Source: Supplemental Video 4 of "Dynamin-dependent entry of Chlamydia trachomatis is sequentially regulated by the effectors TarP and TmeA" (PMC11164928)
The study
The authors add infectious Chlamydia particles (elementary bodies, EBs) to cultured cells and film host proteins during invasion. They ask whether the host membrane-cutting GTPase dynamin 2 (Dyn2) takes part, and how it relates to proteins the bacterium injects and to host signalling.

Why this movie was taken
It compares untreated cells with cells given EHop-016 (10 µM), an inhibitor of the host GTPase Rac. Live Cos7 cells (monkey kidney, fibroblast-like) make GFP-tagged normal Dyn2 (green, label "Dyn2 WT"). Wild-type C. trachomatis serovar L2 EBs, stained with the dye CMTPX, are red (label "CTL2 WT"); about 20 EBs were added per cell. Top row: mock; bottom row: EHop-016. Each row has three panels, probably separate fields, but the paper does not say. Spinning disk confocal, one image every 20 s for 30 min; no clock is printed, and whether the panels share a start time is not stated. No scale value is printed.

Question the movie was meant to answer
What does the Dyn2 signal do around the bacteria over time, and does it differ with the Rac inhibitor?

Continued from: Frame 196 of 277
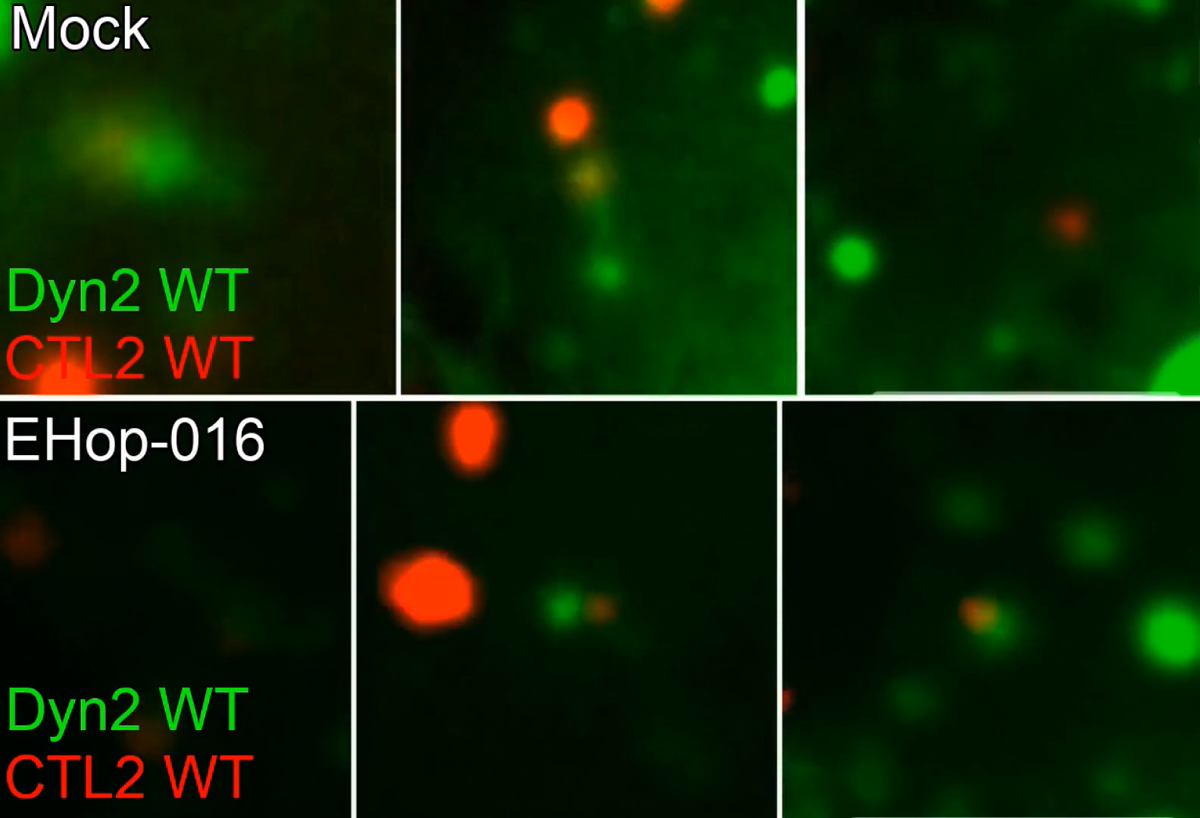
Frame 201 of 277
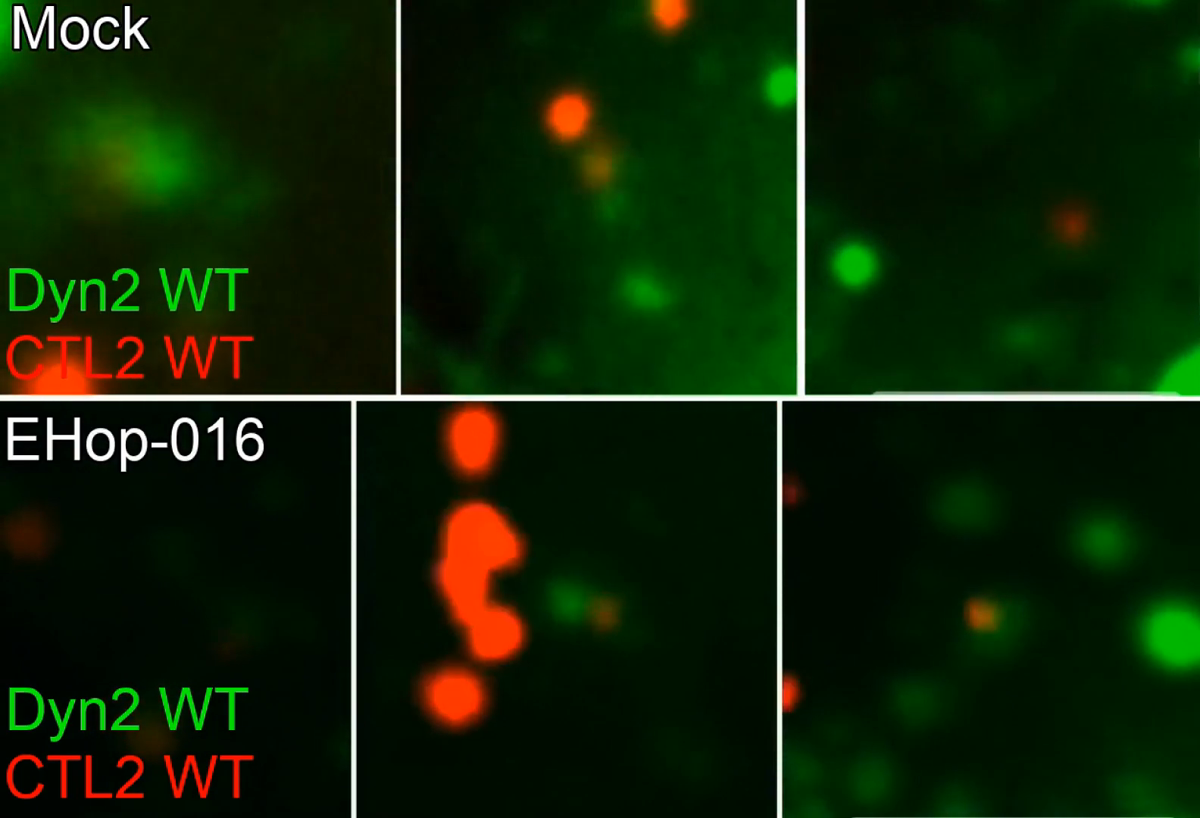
Dyn2 is leaving EBs in both treatments, and the gathering in the third inhibitor field now also looks transient. In the middle mock field, the second EB loses most of its remaining Dyn2 in one 20 s step and CTL2 dominates again, while the Dyn2 spot beside it moves farther off. The strand between them shrinks to a faint remnant at the EB, which fits Dyn2-bearing membrane parting from the site, though a mobile Dyn2 compartment that had only docked there is possible. The EB dims no further, weakening my suggestion that it is moving out of plane.

Under EHop-016, Dyn2 at the third field's EB fades over two steps to about half its peak while the EB and neighbouring Dyn2 bodies persist, favouring local release over focus loss. It never enclosed this EB. The second field's site is the exception: Dyn2 has stayed beside that EB for more than ten minutes, now as a somewhat broader spot. Large CTL2 clumps come and go nearby without recruiting any Dyn2.

In the first mock field, the compact patch spreads back over the blurred EB, so Dyn2 there is still being redistributed.

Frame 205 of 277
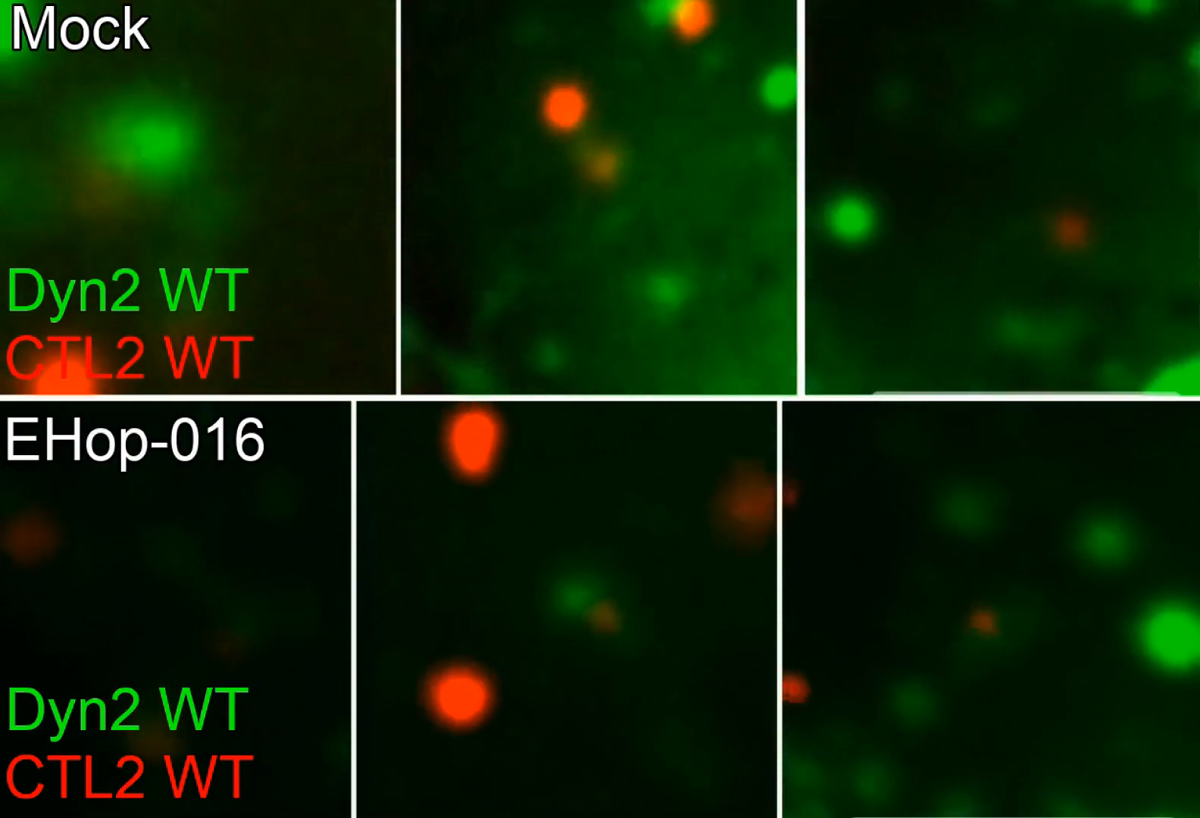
Dyn2 is separating from EBs again, and with EHop-016 present the release at the third field's EB is now almost complete. Its remaining Dyn2 halves in one 20 s step to a faint haze, while neighbouring Dyn2 bodies stay bright. The EB dims but remains, so local release probably dominates, with some focus loss possible. In the second inhibitor field, Dyn2 still sits against one side of its EB after the large clump leaves, so this site is more persistent and does not depend on the clump.

In the first mock field, Dyn2 withdraws from over the EB and condenses into a bright patch beside it, reversing the earlier spread. This shuttling probably reflects mobile Dyn2-rich membrane more than repeated assembly.

In the middle mock field, Dyn2 begins to gather at another CTL2 body, near the upper field edge. That body has been partly in view for about eight minutes without Dyn2, so this is probably new recruitment after a long lag, although its outer side may have hidden some. The strand remnant at the second EB is nearly gone and that EB keeps only weak Dyn2. The departed Dyn2 spot blurs, then sharpens, showing focus variation.

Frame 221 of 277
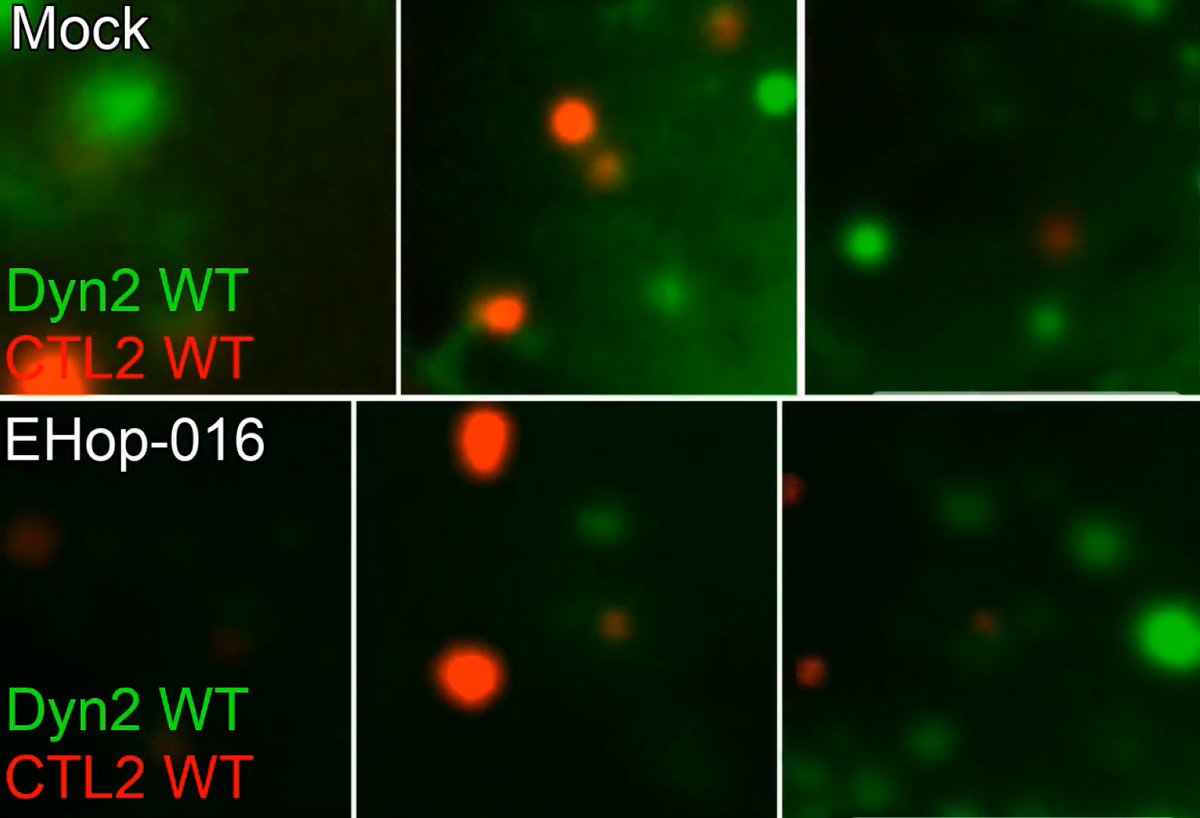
Dyn2 parts from the EB in the second inhibitor field as a compact body, rather than fading in place. It stays against the EB for the first steps, then moves off over about 40 s, lies well clear and remains there, while the EB barely moves and keeps only a trace of Dyn2. Like the mock spot that departed earlier, it may be a Dyn2-bearing compartment leaving the site, or one that had merely docked there. EHop-016 has not prevented this separation.

In the middle mock field, Dyn2 spreads over the CTL2 body at the upper edge, then vanishes within one step as CTL2 also dims. The whole visit lasts little more than a minute and resembles the other transients, though focus may contribute. A new CTL2 body lands at the cell edge and later gains a Dyn2 rim where a Dyn2-bearing process meets it; this could be early recruitment or simple contact.

Dyn2 in the first mock field passes partly over its EB and withdraws again. The third fields' EBs remain without clear Dyn2.

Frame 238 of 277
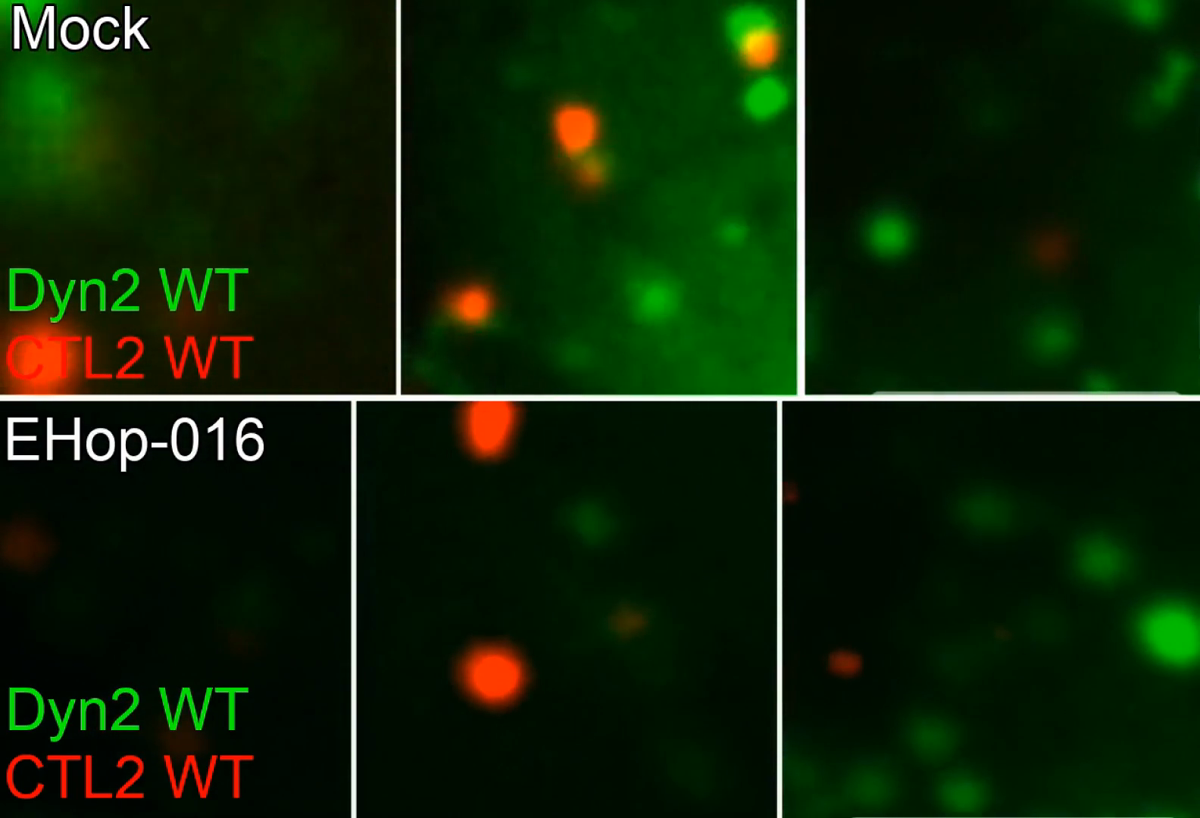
Dyn2 is gathering again at the CTL2 body near the upper edge of the middle mock field, which lost its first Dyn2 coat earlier. CTL2 sharpens there first, without Dyn2. In the next 20 s step Dyn2 caps one side, and one step later a bright Dyn2 body presses against the particle and overlaps it. The neighbouring Dyn2 body stays separate, so this is probably renewed recruitment. However, the particle moves as it brightens, so refocusing or a Dyn2 compartment moving in beside it cannot be excluded.

The CTL2 body at the cell edge loses most of its Dyn2 rim as the Dyn2-bearing process withdraws, so that rim was more likely contact than recruitment. In the first mock field, Dyn2 spreads into a dim haze partly over its blurred EB.

Under EHop-016, no EB starts a new response. The third field's EB fades almost completely while Dyn2 bodies persist; it could have sunk out of plane, detached or been internalised. The second field's EB dims with only trace Dyn2, and its departed Dyn2 body stays clear.

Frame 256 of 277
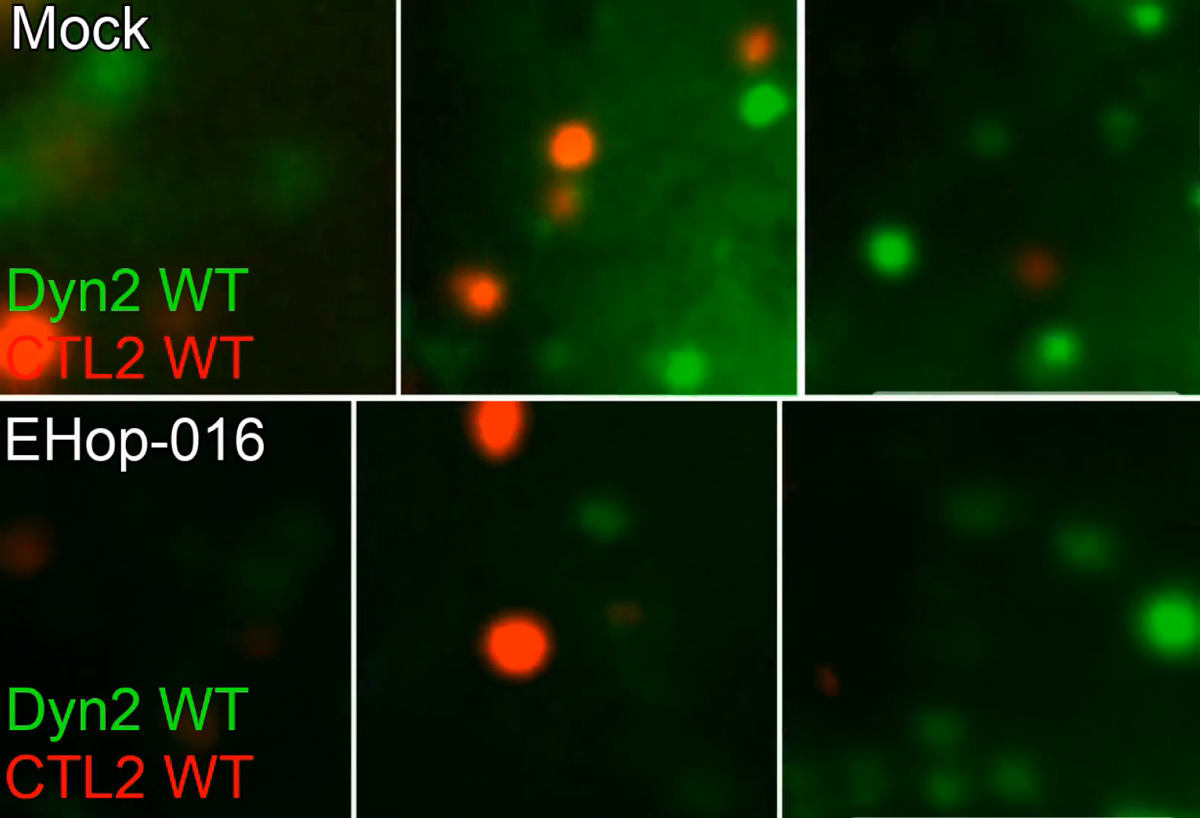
Dyn2 comes off the CTL2 body near the upper edge of the middle mock field for a second time. The bright Dyn2 body shrinks to a one-sided cap in one 20 s step and is gone by the next, while the particle stays, only somewhat dimmer. The neighbouring Dyn2 body remains bright, favouring local release or departure of a Dyn2-bearing compartment over focus loss. Two visits to one particle mean that losing Dyn2 need not mark completed uptake; the first may have been an unsuccessful attempt. The Dyn2 spot that left the second EB earlier is still compact more than seven minutes later and now travels away with no EB attached. A scission collar should not last that long, so it is more likely a Dyn2-bearing compartment.

In the first mock field, Dyn2 spreads over the blurred EB, then thins and ends as patches flanking it, continuing the earlier shuttling.

Under EHop-016, a weak, irregular Dyn2 patch forms again beside the dim EB in the first field, without covering it and at only about an eighth of the earlier peak, so it may be ordinary membrane. The second field's EB loses most of its trace Dyn2 as its CTL2 fades, and the large clumps, now lingering, still recruit none. This late quiet may reflect few fresh EBs as much as Rac inhibition.

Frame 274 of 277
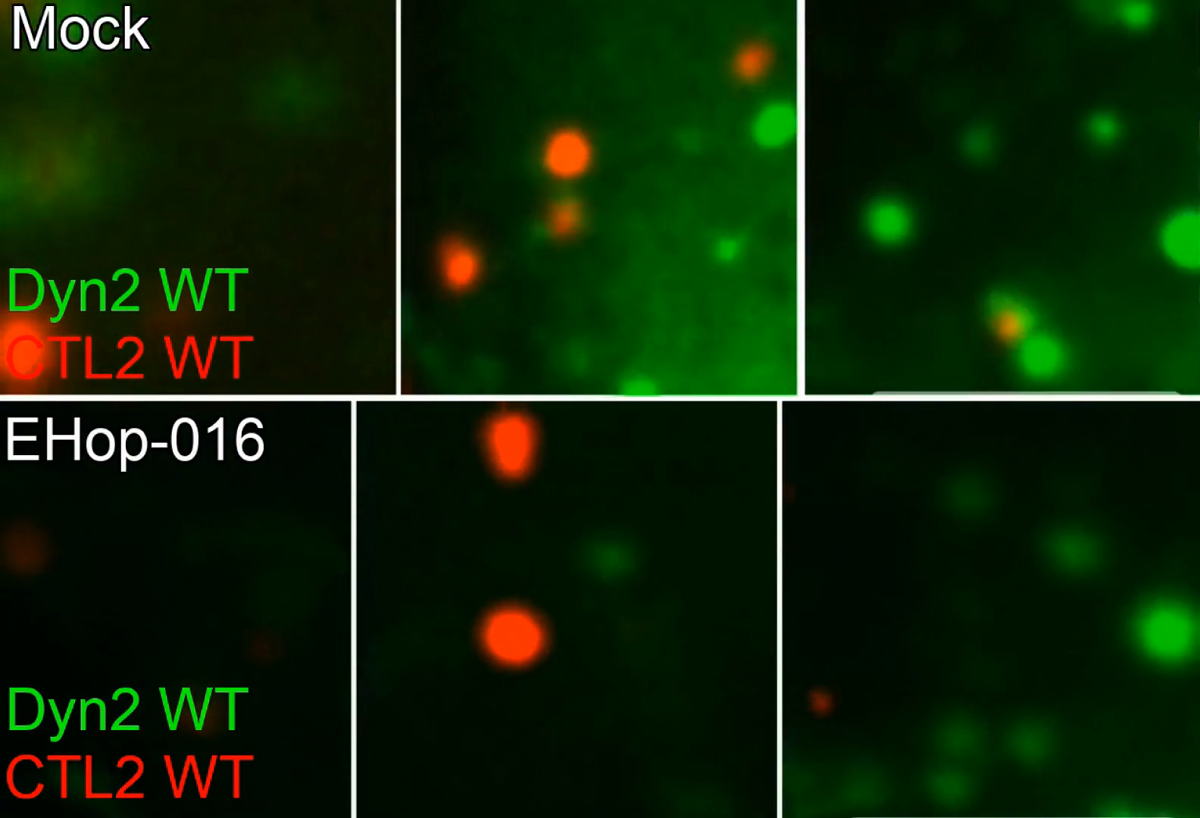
Dyn2 makes another quick visit to the EB in the third mock field that responded near the start. This EB has stayed in view since then, drifting slowly, so about 19 minutes separate the starts of its two gatherings. The EB first sharpens, still bare; Dyn2 then caps its upper edge and, one 20 s step later, forms a bright body beside it. Over the next two steps Dyn2 spreads across the EB, then falls by nearly half in the last step while CTL2 stays bright. Neighbouring Dyn2 bodies stay bright, including the one the EB drifts against, so local assembly and release seem likelier than docking of that body. The first visit therefore did not remove this EB for good, which supports repeated attempts at one site.

In the middle mock cell, a small Dyn2 spot brightens gradually without an EB, probably ordinary membrane traffic. In the first mock field, Dyn2 condenses over its blurred EB, then spreads and dims.

Under EHop-016, no bright new gathering appears. The third field's responding EB stays undetectable; the small CTL2 particle still visible there is a different one that entered from the field edge, and it has no Dyn2. The second field's EB also becomes undetectable, long after its Dyn2 left. These losses could mean sinking, uptake or detachment.

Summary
Chlamydia EBs attach to Cos7 cells, and host Dyn2 gathers for minutes at some of them. Times count the 20 s images: the opening image is held for 18 frames, and all 87 images span about 29 min. In mock cells Dyn2 starts at single EBs at about 8, 10.7 and 17.7 min, three to five minutes after each arrived. It covers them for about one to three minutes, then leaves; at the second it keeps shuttling to the end. With EHop-016, Dyn2 gathers at one EB in each field, from about 9, 10.5 and 18 min, then fades or parts. Late bright visits (from about 21 min) occur only in mock cells. CTL2 dims by half or more at all six EBs after Dyn2 gathers. In other work such loss is used to time uptake [PMC12203932], but a bare neighbour dims too and some signals return, so uptake is not shown. In other work TarP is needed to bring Dyn2 and TmeA acts after that [PMC12203932], so Dyn2 probably acts on the folding membrane. Actin, effectors and scission are not shown.

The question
Partly answered. Dyn2 appears at individual EBs minutes after attachment, often from one side, and builds within one to two minutes. EHop-016 does not abolish this. Peak Dyn2 around inhibitor-treated EBs is about 40–75% of mock peaks in display brightness, and mock peaks are close to display saturation. Two of the three inhibitor EBs respond about three minutes after arrival, as in mock; the third takes about ten. Half-peak durations overlap (about one to three minutes mock, two to three inhibitor), but Dyn2 stays beside one inhibitor EB until about 22 min. That is not peculiar to the drug: a mock EB in the companion wortmannin movie (Video 5) also keeps Dyn2 for about ten minutes. So the difference seen is mainly in strength and enclosure. This fits a partial Rac contribution; in other work TarP also engages Sos1, which can stand in for the Vav2 route that EHop-016 blocks [PMC2279300, PMC9970268]. It is not established: three clear first responders per treatment, dimmer GFP-Dyn2 in two inhibitor fields, unknown display scaling, focus drift, and no measure of Rac inhibition.

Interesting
1. Dyn2 visited one mock CTL2 body twice (about 21 and 24.5 min), and the third mock field's EB twice (about 8 and 27 min), with that EB tracked throughout. Dyn2 loss therefore need not mean uptake. Fairly sure of the second visits, though focus may contribute. Test: 3D imaging at 1–2 s intervals with an outside-only EB label.

2. Touching or neighbouring particles behaved differently: the second middle mock EB gained a coat while the larger body against it gained none (frames 175–184), and one of two inhibitor-treated neighbours responded (frames 115–152). Mock neighbours in Video 5 differ too. The trigger may be each EB's own effectors. Fairly sure of the difference, unsure of the cause. Test: mix differently labelled wild-type and TarP- or TmeA-deficient EBs on one cell.

3. A compact Dyn2 body moved away from an EB in mock (about 19–20 min, joined by a strand) and with EHop-016 (about 22 min). The mock body stayed compact for some eight minutes and may be an older Dyn2 spot that had docked, so it is more likely a compartment than a scission collar. Low confidence. Test: membrane and endosome markers, with endogenously tagged Dyn2 to exclude overexpression bodies.

